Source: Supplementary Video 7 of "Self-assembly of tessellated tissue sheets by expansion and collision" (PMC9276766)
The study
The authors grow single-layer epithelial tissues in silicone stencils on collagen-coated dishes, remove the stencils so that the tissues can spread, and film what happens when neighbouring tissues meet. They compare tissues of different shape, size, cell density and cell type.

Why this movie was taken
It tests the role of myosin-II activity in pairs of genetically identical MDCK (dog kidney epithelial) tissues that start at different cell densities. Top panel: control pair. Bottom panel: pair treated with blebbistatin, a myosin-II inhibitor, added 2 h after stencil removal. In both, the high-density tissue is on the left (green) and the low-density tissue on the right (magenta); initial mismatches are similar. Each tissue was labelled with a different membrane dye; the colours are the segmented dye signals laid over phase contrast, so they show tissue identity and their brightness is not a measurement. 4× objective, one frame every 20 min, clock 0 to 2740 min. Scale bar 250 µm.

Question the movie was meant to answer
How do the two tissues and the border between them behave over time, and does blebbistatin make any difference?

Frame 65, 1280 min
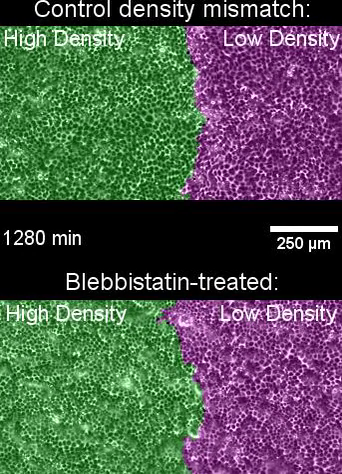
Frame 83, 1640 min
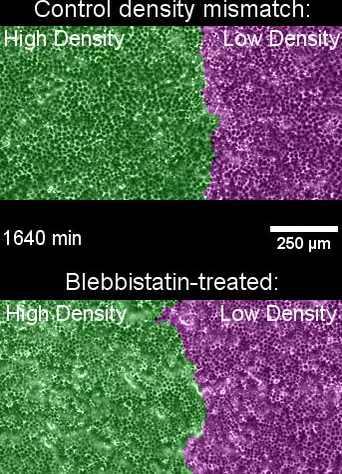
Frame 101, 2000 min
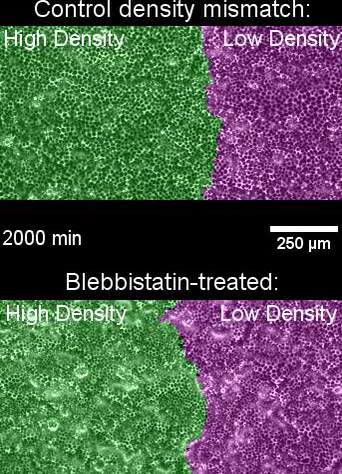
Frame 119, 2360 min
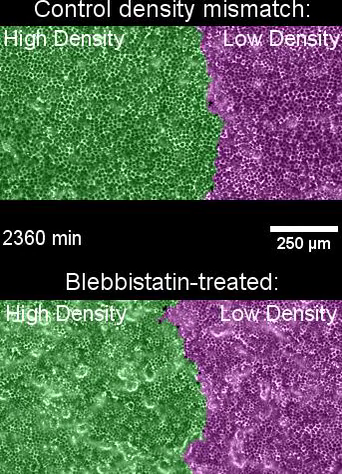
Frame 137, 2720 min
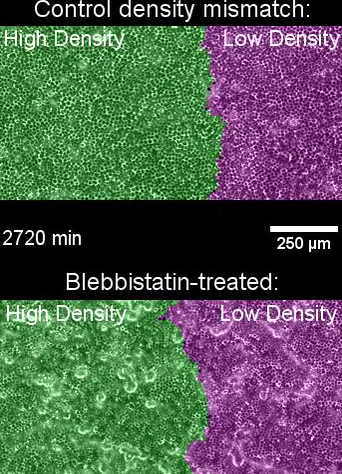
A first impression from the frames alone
Fixed multicellular rings accumulate in the treated dense sheet once it stops migrating. Frames: bright blurred patches appear in the treated dense sheet from about frames 63-67. Several become closed rings by about frames 87-102. They multiply, some in clusters, and hold position to the end. The control dense sheet reaches similar packing and is also nearly still from about 2000 min, yet shows no comparable stable rings, so crowding alone is a weak explanation. Known: mature MDCK sheets form fluid-filled domes, and myosin-II sets cortical tension and helps cells extrude. Inference: when a sheet cannot relieve crowding by lateral flow or extrusion, it may go three-dimensional, as domes, folds or piled-up cells. The onset roughly matches the treated border's stall (1280-1640 min), which suggests the two outlets trade off.

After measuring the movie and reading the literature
Fixed rings build up in blebbistatin-treated dense sheet
In the single filmed pair of kidney-cell sheets given a myosin-II blocker, fixed bright patches and rings rose from 0 to 8-9 detected objects behind the border of the dense sheet, against 0-1 at the same late times in an equal area of untreated dense sheet; whether they are raised, and whether the drug caused them, is untested.

Three tests this claim needs cannot be run: height of the objects, repetition in another treated pair, and a vehicle-treated sheet. What follows concerns one treated pair.

Seen. In the treated dense sheet, blurred patches and short ridges sharpen into crescents and rings and stay put. Four rings chosen by eye are 26-46 um wide, two to three cells, and 4 of 4 shift by no more than a pixel per axis over frames 110-130. Strict detection gives 0 objects at frame 40, 4 at 88-112 and 8-9 at 120-128; an equal area of control dense sheet gives 0-2 throughout and 0-1 at the end. At frame 132 the treated dense sheet leads every untreated sheet tested at 9 of 9 detector settings. Drawn rings are recovered about half the time, early and late alike. Untreated panels in Videos 5 and 6 show no such late build-up.

Against. The treated low-density sheet shows some late ridges but no accumulation: 2-3 strict objects early, 4 and 2 late. Looser, time-averaged counts are already high in the treated sheets at frame 45, partly because averaging favours slow tissue; single frames show no early difference, and overlap with untreated sheets at frame 80. Two untreated sheets briefly give 4-5 strict objects at frame 40. Only 1 of 4 ring centres is clearly smoother than background.

Stillness or crowding alone fits poorly. At about 2 um/h the treated dense sheet has 2-4 strict objects and the control 0-1, though these are small numbers and coarse speeds. Crisp-patch density matches control at frame 80 and is lower late, but was 5 % higher at frames 45-60 and may be undercounted late.

Inferred. The objects are probably out-of-plane relief: blurred precursors beside sharp cells, ridges becoming rings, one-sided bright crescents. Folds, fluid domes and heaps of cells cannot be separated. Simple domes are somewhat disfavoured, since blebbistatin tends to contract existing ones. Drug rather than dish as the cause is likely but untested. The proposed trade-off with border motion is not shown: 13 of 18 late objects trace to after the border stall near frame 75 and 5 to before, but slowing is gradual and fixed-place tracing dates moving objects late.

The source reports only reduced boundary displacement, with three treated traces in Supplementary Fig. 6. The nearest opened paper shows single MDCK cells bulging by 1-2 um under myosin inhibitors. What is left as new is the larger, lasting structure in one sheet. Z-stacks of replicate treated and vehicle pairs would decide.

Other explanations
Form of the object (shares of 100 with folds/ridges at 40):
1. Fluid-filled domes, 20. For: MDCK sheets dome; PMC10690596 cites Y-27632 swelling domes. Against: the same paper reports that blebbistatin makes domes unstable, often contracting within hours, while these persist for many hours.
2. Heaps of unextruded or dead cells, 15-20. For: some objects are granular. Against: closed rims and ridge precursors.
3. Giant multinucleate cells, 8. For: blebbistatin causes multinuclearity in HeLa (PMC4886532); one ring centre is smooth. Against: ridge precursors; treated low-density sheet's cell count rises like control (3,425 to 4,966 per mm2).
4. Holes, 5. For: a trapped gap also has a bright rim and flat interior (SD 19.5), like 1 of 4 rings (SD 16). Against: gaps shrink and close, rings arise in covered tissue and stay.
5. Precipitated drug, 5. For: 25 uM exceeds the solubility in PMC4886532. Against: growth out of the cell layer.
6. Imaging or detector effect, about 3 for the visible rings, but motion and cell size do affect the counts (observation b-e).
Cause: dish, seeding or batch difference instead of the drug, about 30 %. No vehicle control was seen in the Methods passages read, and there is one treated pair.

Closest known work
Nearest opened: PMC13244296. MDCK monolayers in 30 uM blebbistatin, Y-27632 or ML-7 lose apical flatness; single cells get dome-like caps, micro-height 1.30 to 2.44 um. Same: cell line, drug, lost flatness. Differs: single-cell relief, measured in section. Left as new: fixed objects 26-46 um wide that build up over about a day, in one sheet, without height data.
PMC10690596 (opened): epithelial domes; blebbistatin often contracts existing ones. Same: multicellular relief and myosin. Differs: pre-formed domes, 2 h drug, opposite direction.
PMC4886532 (opened): precipitation and multinuclearity, basis of two rivals.
PMC4337653 (abstract only): blocked S1P2 extrusion leaves cell masses.
PMC9276766 (source, opened): boundary displacement only.
Work on contractile tension keeping compressed epithelia flat is recalled from memory; a search did not find it, so it is untested as prior art.

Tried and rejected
Band-pass SD and bright fraction: dominated by cell outlines, small late rise only. Lag correlation: rises in all panels as they slow. Spectrum spacing: captured by ring-scale relief in treated panels, not used for their density. Fixed-window minima counts fall in treated dense sheet, 2,693 to 2,179 per mm2, judged defocus-affected. Template drift before frame 100 unreliable (match 0.2-0.6). Looser object counts: high from early in both treated sheets and flat in the sparse one, so strict counts and single-frame counts carry the accumulation claim. Not run: blind counting of closed rings, and a check for shared tissues between Videos 5, 6 and 7. Cannot be run: z-stack, further treated pairs, vehicle.

